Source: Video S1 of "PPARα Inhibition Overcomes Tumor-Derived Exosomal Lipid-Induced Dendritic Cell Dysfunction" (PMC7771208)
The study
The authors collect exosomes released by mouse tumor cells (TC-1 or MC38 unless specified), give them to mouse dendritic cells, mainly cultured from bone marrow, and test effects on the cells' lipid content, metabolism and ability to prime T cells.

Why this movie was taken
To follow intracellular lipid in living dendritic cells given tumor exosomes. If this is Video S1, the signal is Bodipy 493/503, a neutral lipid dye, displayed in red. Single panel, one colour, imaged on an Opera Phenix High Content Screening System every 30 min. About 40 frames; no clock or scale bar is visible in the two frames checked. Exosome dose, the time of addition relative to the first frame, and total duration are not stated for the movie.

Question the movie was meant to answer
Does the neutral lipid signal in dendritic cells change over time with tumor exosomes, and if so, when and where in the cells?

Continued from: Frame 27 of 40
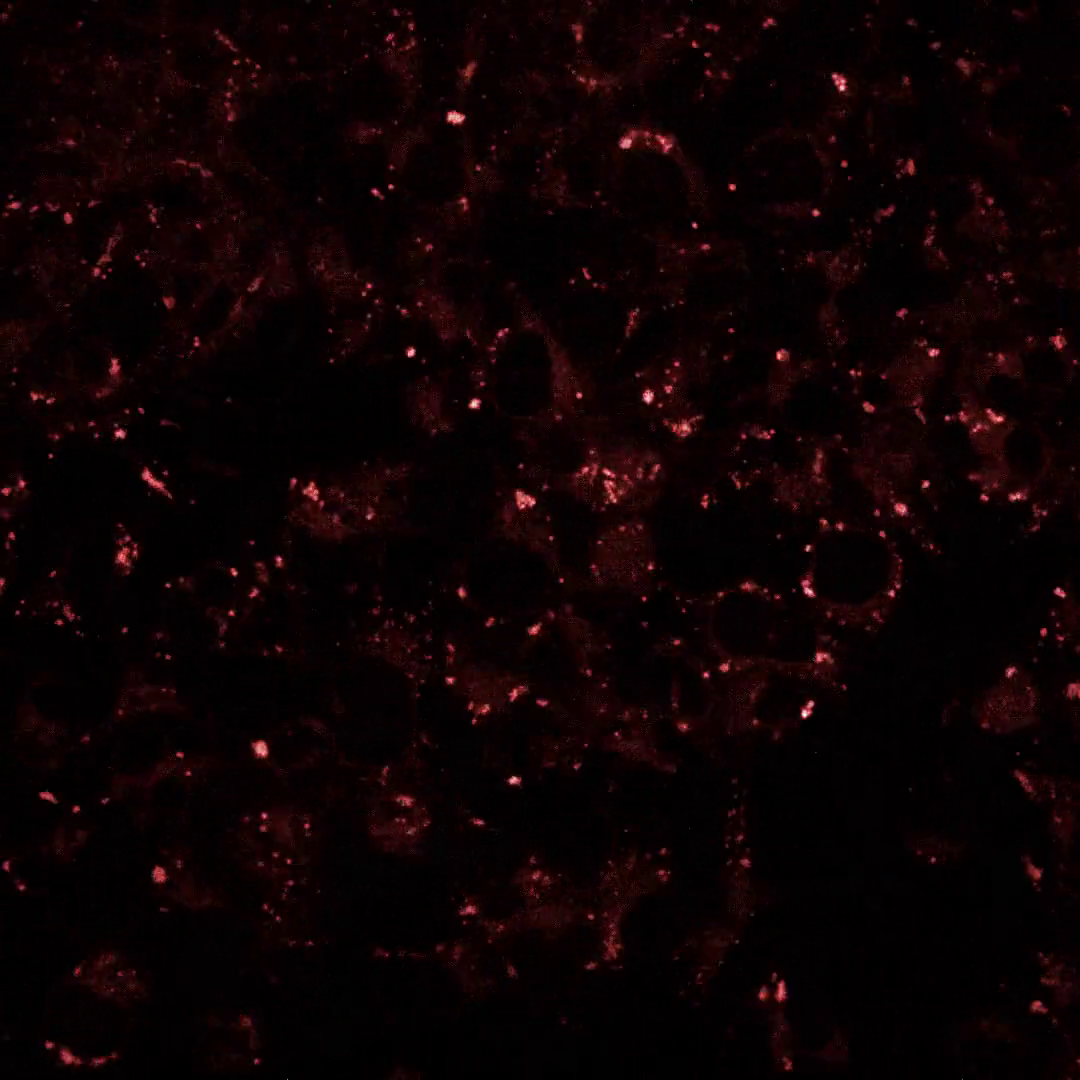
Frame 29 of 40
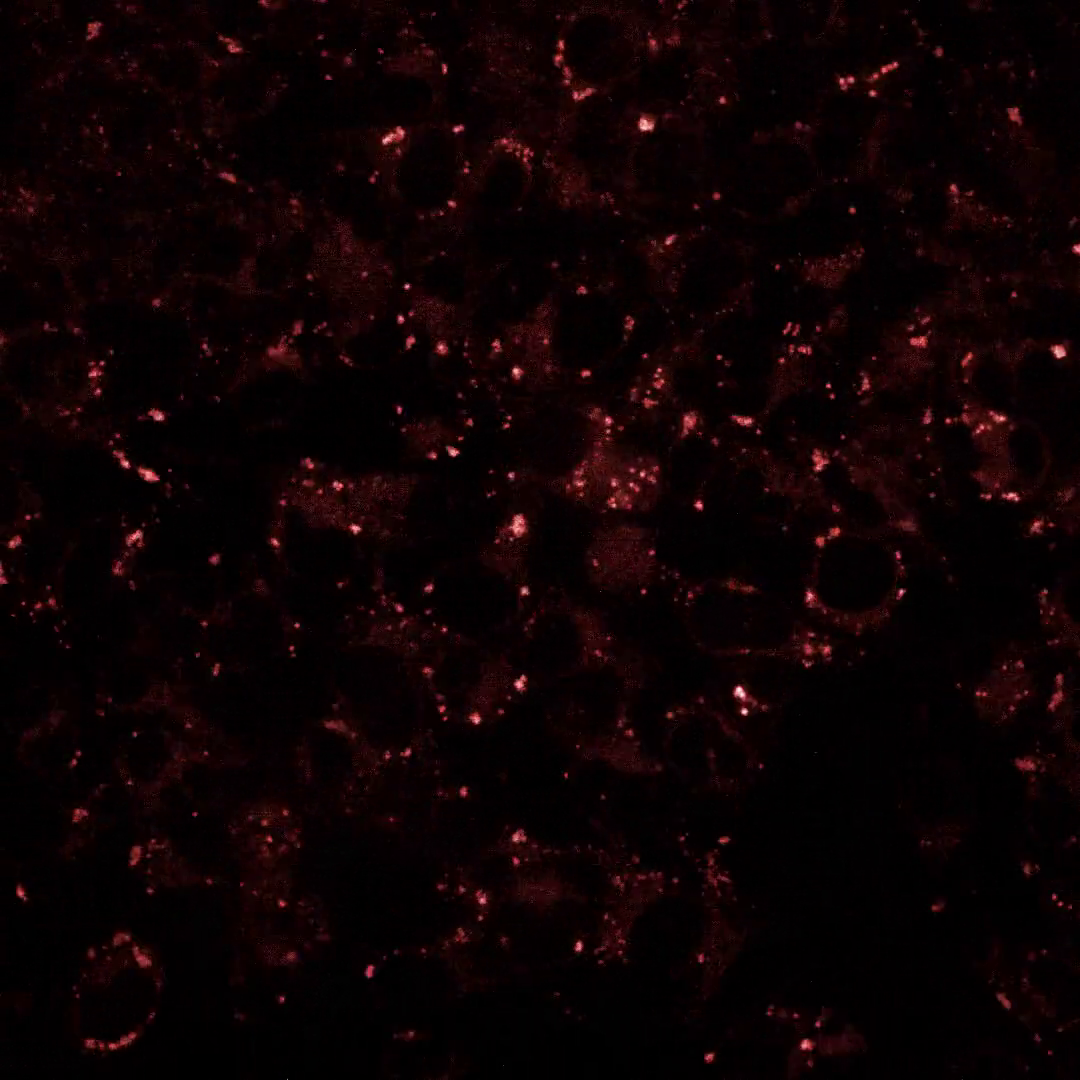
The dendritic cells keep redistributing their lipid, mostly by dispersing clusters within the cytoplasm, without a clear net gain. In the central cell, the crowded puncta of frame 27 become well-separated spots over a hazy body by frame 29. Its left-hand neighbour loosens a cluster from one end, and its puncta end up spread around a broader haze. Droplet transport, probably along microtubules, and cell flattening could both do this. A compact clump between these cells stays together throughout, so dispersal is cell-specific, not a field-wide focus effect.

The cell below the centre shows only a few spots, which come and go between frames over a steady haze; this makes lipolysis a weaker explanation for its earlier loss than droplets moving through focus.

In the lower left corner, puncta extend from an arc into a beaded rim around a dark oval, again probably perinuclear droplets. The file beside the sparse area shortens and breaks into a loose group, as expected if a cell edge moved or retracted.

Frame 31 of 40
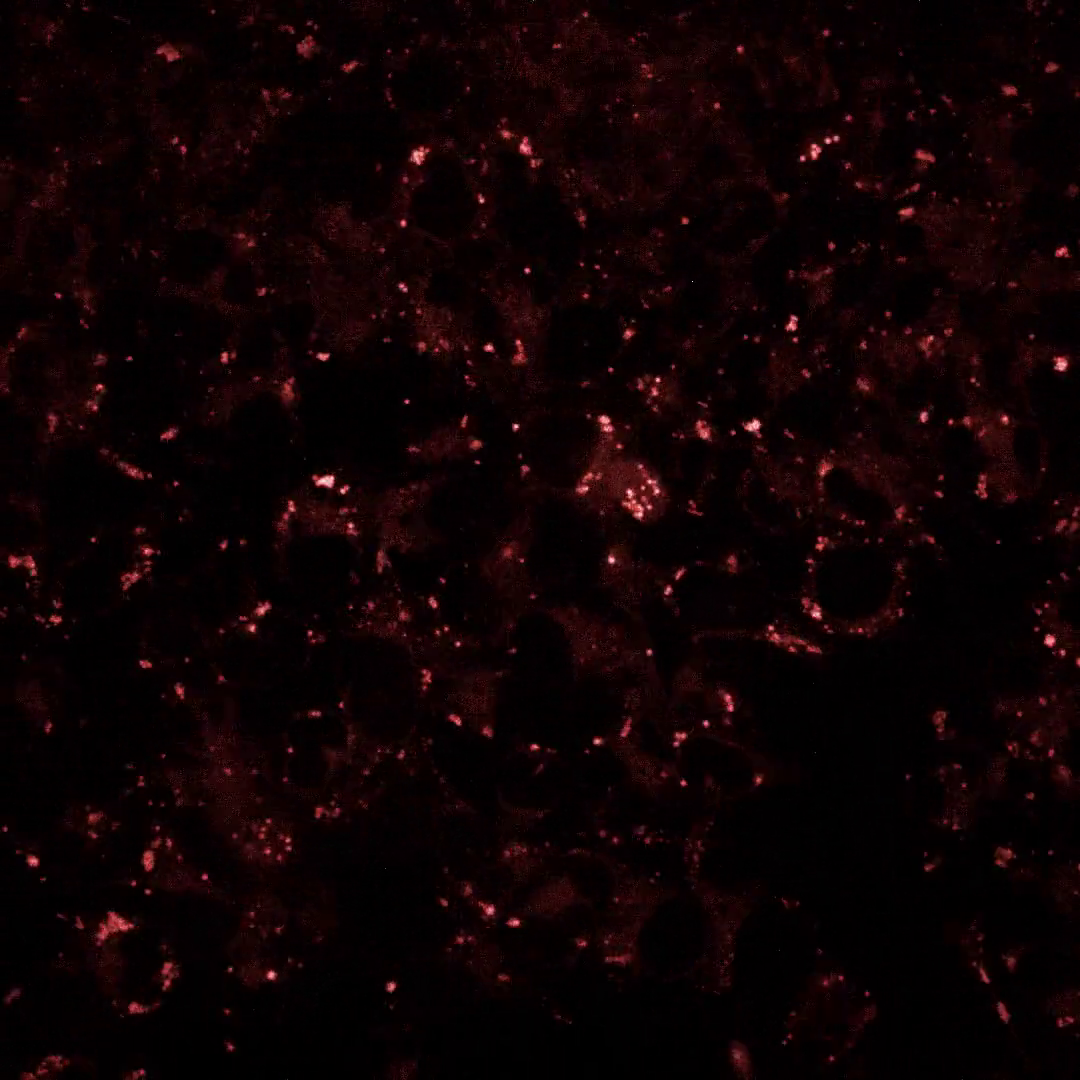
The dendritic cells are now regathering lipid that had dispersed, with a small rise in the total signal in puncta, about half of which cell spreading could account for. In the central cell, puncta shift toward one side by frame 30 and pack into a tight, still grainy cluster by frame 31, with smaller groups at the opposite side and tip and haze between them; this cell's stored signal rises by about a quarter. The left-hand neighbour also goes from scattered spots to a bright clump. Reversal of the earlier spreading within an hour favours reversible droplet transport, probably by opposing microtubule motors, or cell reshaping; the separate spots argue against complete fusion. In other cells, droplets driven by dynein and kinesin on microtubules do move both ways [PMC4976208].

In the lower left corner, part of the beaded rim thickens into a clump on one side by frame 30 while the rest still follows the oval, and the large oval right of centre keeps its rim.

The compact clump between the central cell and its left-hand neighbour is gone by frame 30, so it dispersed or left focus. The cell below centre loses most of its haze by frame 31, probably by moving or changing shape, since its diffuse signal drops too, which droplet lipolysis alone would not explain.

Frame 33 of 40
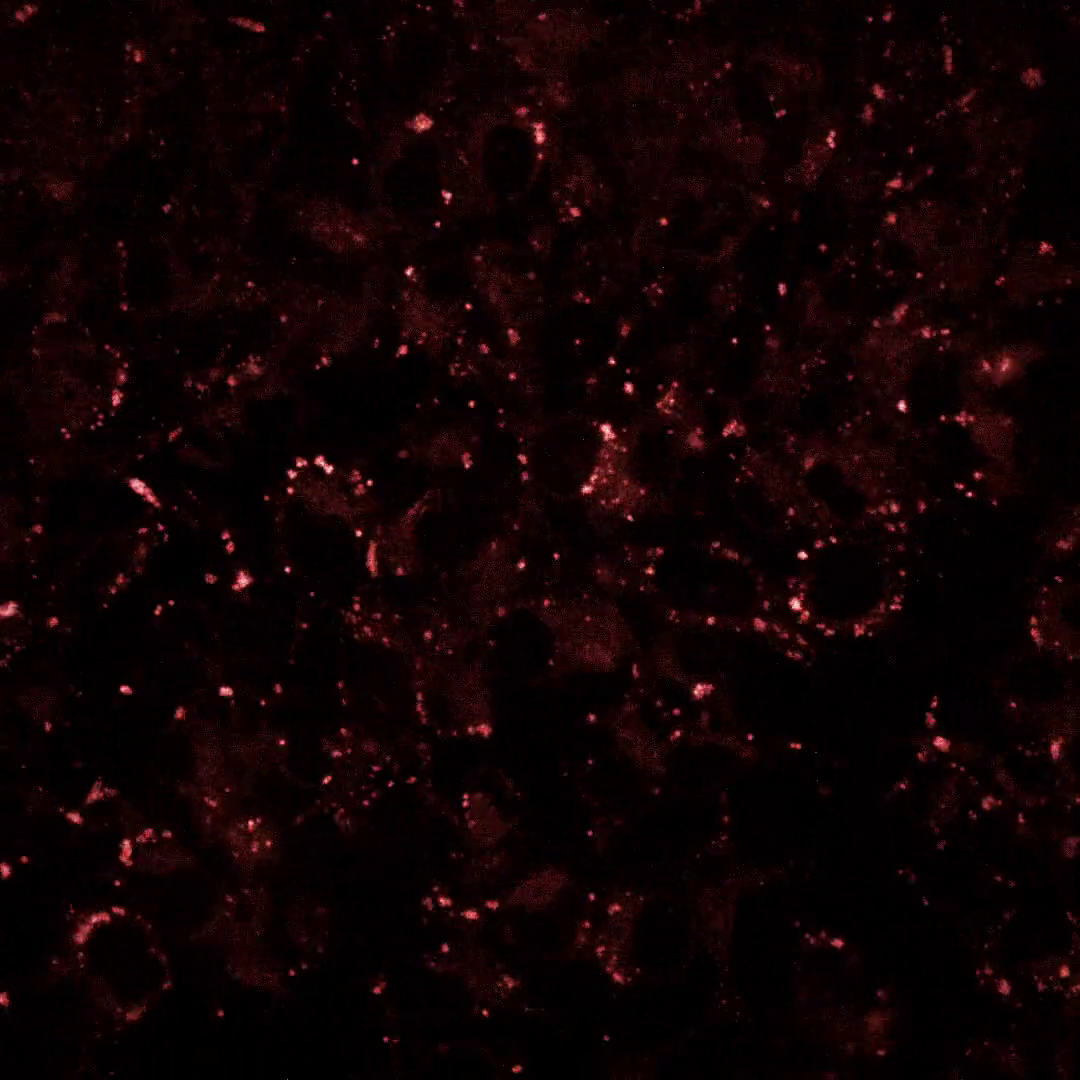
The dendritic cells disperse their clustered lipid again, with no clear net gain across the group, while the haze extends over more of the field as cells spread. In the central cell, the tight cluster loosens into a file along one margin by frame 32 and is largely gone by frame 33, leaving bright puncta at the tip and opposite edge and finer ones over a narrower hazy body. The cell probably contracted or turned as droplets moved; some lipolysis or movement out of focus could also explain the missing spots. Its left-hand neighbour spreads its bright clump into an arc of separate puncta capping the haze, so that clump was probably grouped droplets, not one fused store.

Storage moves in opposite directions in different cells. As the central cell's signal falls by about a quarter, the beaded rim of the large oval right of centre brightens by about 40%. In the lower left corner, the clump extends into an arc around the dark oval. Such repeated gathering and spreading fits reversible droplet transport and cell reshaping.

Beside the left-hand neighbour, a short rod of signal sharpens by frame 32 and persists, in the same place as the straight file of frames 20 to 22 and 26. Droplets probably repopulate a lasting thin process there, or it returns to focus.

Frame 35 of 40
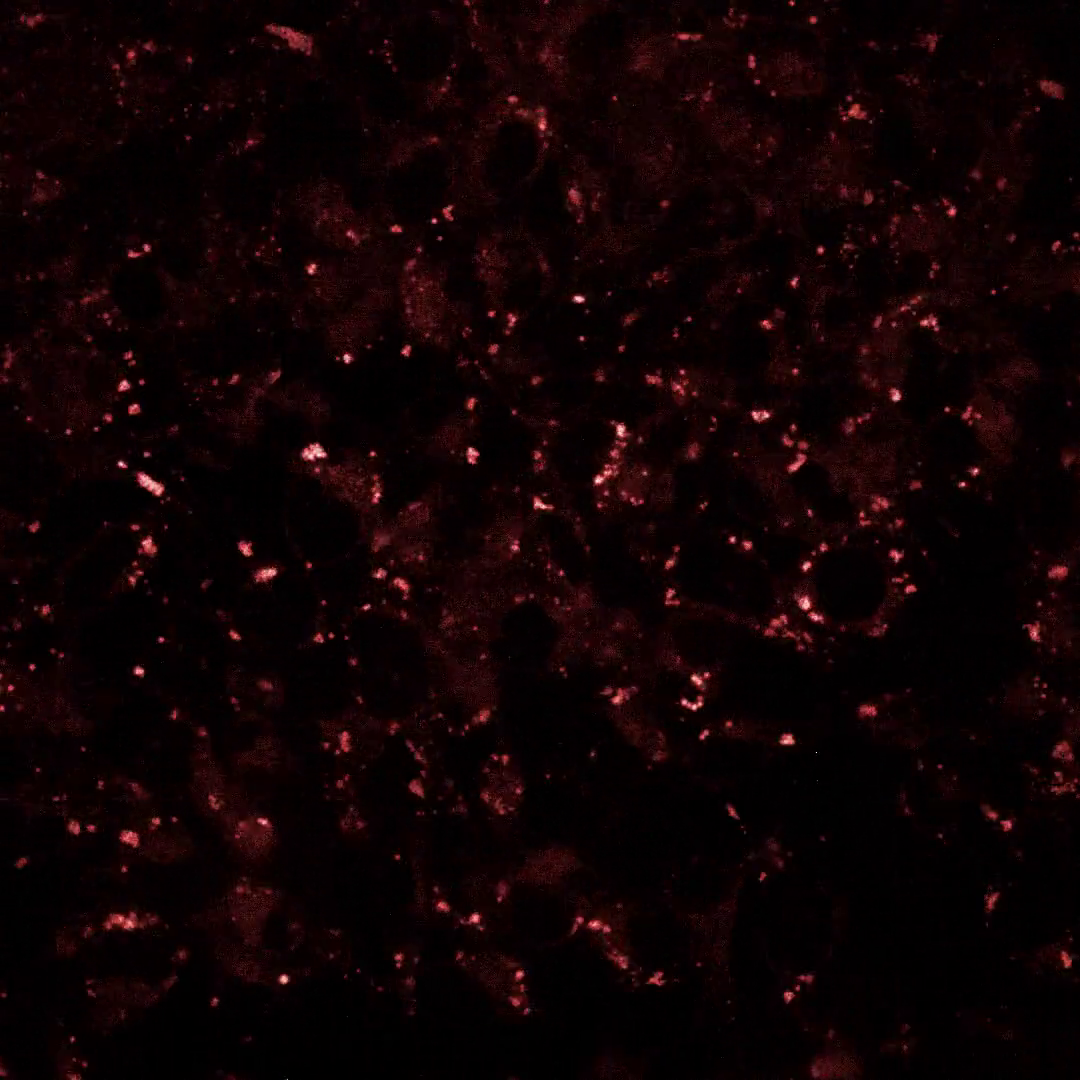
The dendritic cells are regrouping their lipid into coarser clusters, with a modest net gain: the signal in puncta rises by about 10% although cells cover no more of the field than at frame 33. The left-hand neighbour shows the order of regrouping: its arc of separate puncta splits by frame 34 into a small rosette and a short column, and by frame 35 the rosette is a tight, bright clump with a smaller group still across the haze. Droplets probably converge by transport or cell reshaping; the clump may be docked droplets, since similar clumps have come apart before.

In the central cell, puncta line up along one margin by frame 34 and form a coarser file by frame 35. This return within an hour weakens lipolysis as the reason for their loss at frame 33.

The large oval right of centre keeps its rim, now in coarser groups and with slightly more signal, so it holds at least as much lipid as before. In the lower left corner, the arc flattens into a bar by frame 35, probably as the cell changes shape. The short rod beside the left-hand neighbour is gone by frame 34, so its droplets moved on or it left focus.

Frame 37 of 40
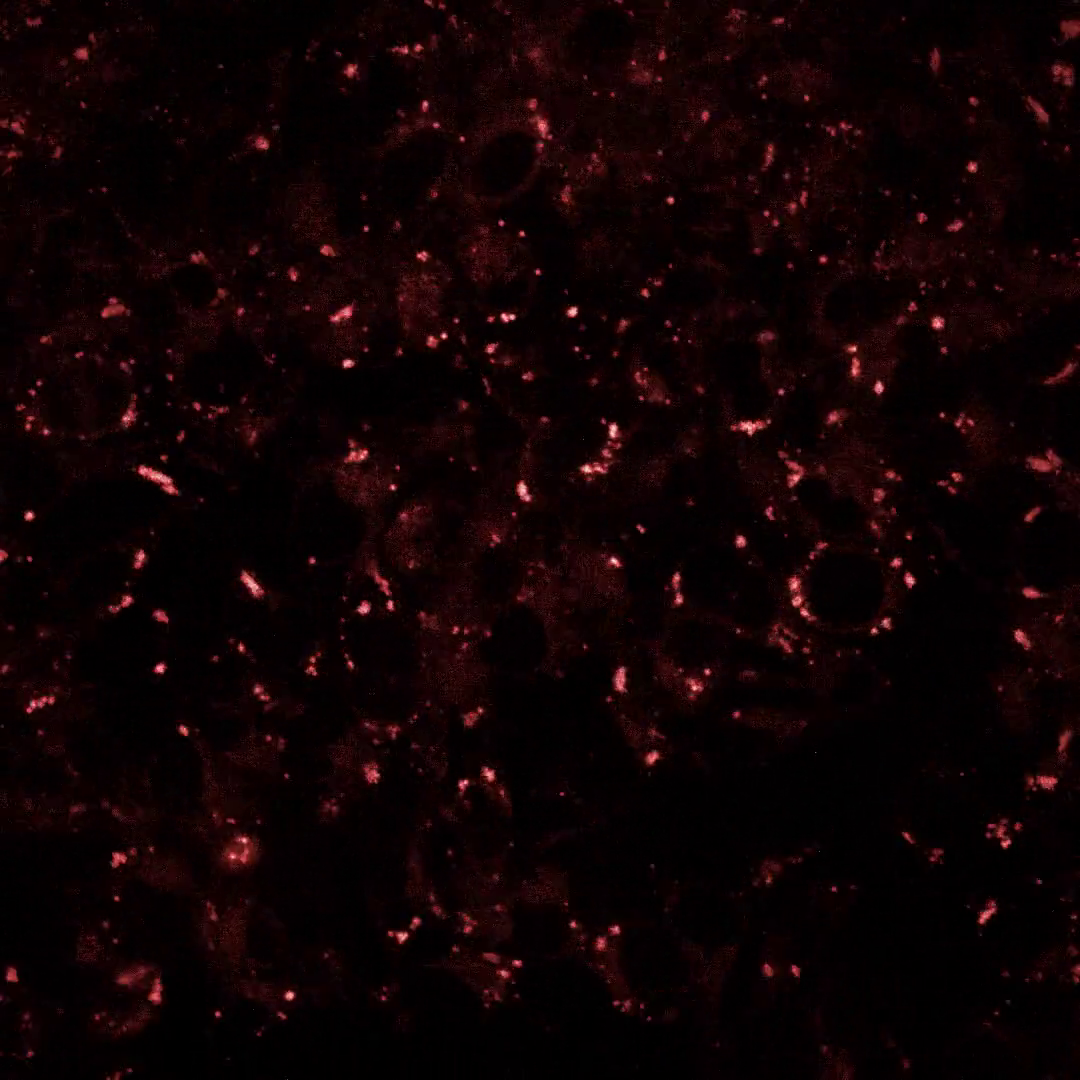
The dendritic cells keep regrouping lipid into coarse, often elongated clusters, without a clear net gain. Left of centre, two neighbouring clumps stay separate through frame 36, then give way to a single rod by frame 37. Converging droplets probably docked together, though fusion cannot be excluded. The central cell keeps its marginal file throughout, while its left-hand neighbour's bright clump shrinks beside the haze, so droplet arrangement still differs between adjacent cells.

In the lower left, a compact hazy cell goes from about one bright spot to several by frame 37. Droplets gathering as the cell rounds, or entering focus, explain this at least as well as new synthesis. In the corner, the bar becomes a clump with a separate arc, then a curved hazy body with puncta along one edge, probably through cell reshaping.

The large oval right of centre shows a thin, nearly continuous rim linking its puncta, as does an oval in the upper group. This supports lipid lying in a thin cytoplasmic shell, around either a nucleus or a vacuole.

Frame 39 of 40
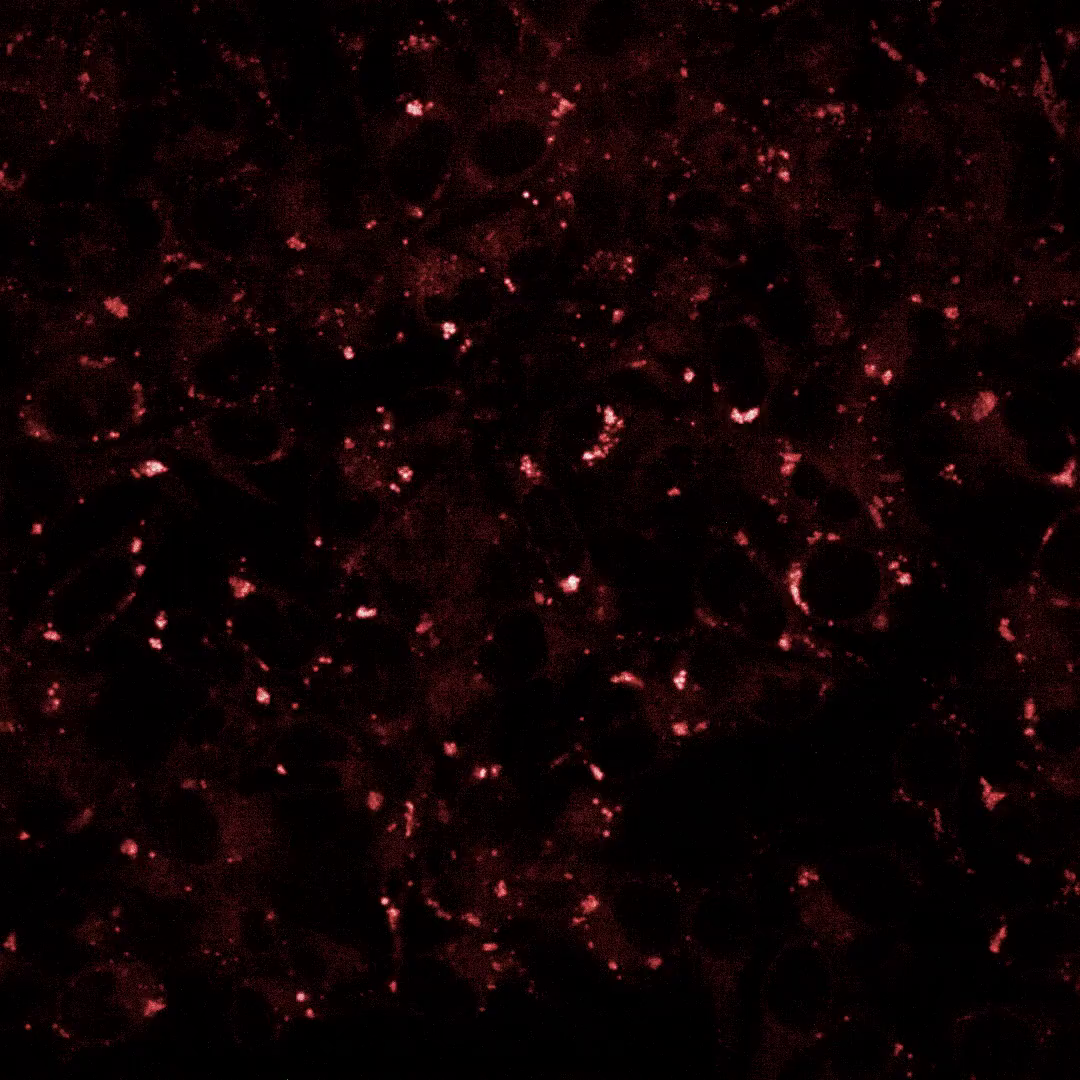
The dendritic cells keep their lipid in clusters of separate droplets, many now gathered beside dark ovals, without a clear net gain. In the central cell, the marginal file curves around a dark interior by frame 38 and shows its many small puncta at frame 39. To its right, an irregular row becomes a bright cap at one end of an elongated oval. The large oval right of centre goes furthest: its separate rim puncta crowd into one bright crescent on the side facing the centre of the group by frame 38, and it persists at frame 39. These changes suggest droplets collected beside a nucleus, probably by microtubule transport, although cell rotation could also reveal such caps.

Left of centre, one rod shortens into a compact clump, while another becomes an irregular group, so these were probably flexible assemblies of docked droplets. Below the centre, a bright clump appears within 30 minutes over a hazy area, better explained by gathering or entry into focus than by new synthesis.

The compact hazy cell at lower left loses its puncta by frame 38, so its earlier increase was transient. The extra fine puncta and clearer ovals at frame 39 arrive with a less compressed image, while coarse clumps and average haze stay level, so they are not a burst of new droplets.

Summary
Dendritic cells store surplus fatty acids as neutral lipid in ER-derived droplets and release them by lipolysis or lipophagy. With the lipid dye, probably Bodipy, bright puncta report mainly droplets, and haze reports membrane-rich cytoplasm.

At 0 h, most cells hold fine puncta and a few carry bright clusters. By 2.5 h the signal in puncta is about 70% higher. From about 3.5 to 6 h fine puncta seem to vanish while coarse ones stay; the image loses fine detail then, so this is probably not lipid loss. From about 6.5 h the signal climbs again, almost without interruption, to 19 h. A dip at 10 h recovers within about an hour and is probably focal.

Cells also spread over more of the field, from about a fifth to three fifths, so much of the climb is more visible cell area. Stores still coarsen: at 19 h coarse puncta are about eight times as common as at 0 h, while fine puncta change little. Between 13 and 17 h, the central cell and its neighbour repeatedly disperse and regather puncta, probably by microtubule transport and cell reshaping. By 19 h many clusters lie beside dark ovals that are probably nuclei.

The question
Yes, the neutral lipid signal rises, but the cause is not shown. Total signal in puncta grows about fivefold from 0 to 19 h. Divided by the area cells cover, it is still nearly twofold higher, and the haze within cells stays nearly level, so lipid in discrete stores rises more than overall staining. Individual cells agree: the central cell's stores, if it is the same cell, roughly triple from the first hours to frames 27–39, and the rim of the oval right of centre more than doubles between frames 23 and 39. The gain is clearest at 2–2.5 h and again from about 6.5 h onward. It lies in the cytoplasm, increasingly in coarse clusters beside or around dark ovals.

Focus, compression, slow dye loading and cell crowding add uncertainty. The companion PKH67 movie shows few exosome spots at first and many more over the following hours, which suggests that exosomes were given near the start and fits lipid gain alongside uptake. Neither movie includes untreated cells, so the rise cannot be attributed to exosomes. The last image repeats frame 39, so it adds no time point.

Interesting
1. Droplet clusters disperse and regather within about an hour (frames 27–35). In other cells, droplet redistribution needs microtubules, dynein and kinesin-1 [PMC3764060]; motors here may switch droplets between spreading and central collection, perhaps controlling access to lipases or mitochondria. The rearrangement is clear; the mechanism is a guess. Test with faster 3D imaging, nocodazole or dynein inhibition.

2. One oval right of centre keeps a rim of puncta that brightens and then gathers into a crescent (about frames 23–39). Droplets may be held around a nucleus, or lipid may line a large vacuole in a less motile cell. The gain and persistence are fairly certain; identity is not. Test with nuclear, perilipin-2 and LAMP1 markers.

3. Neighbouring cells differ in lipid load from frame 1 onward. Maturation state, lineage or exosome uptake could set storage capacity; focal depth contributes. I am moderately sure the differences are biological. Test by tracking labelled exosomes and lipid in the same cells, then sorting high- and low-lipid cells for maturation markers and T-cell priming.

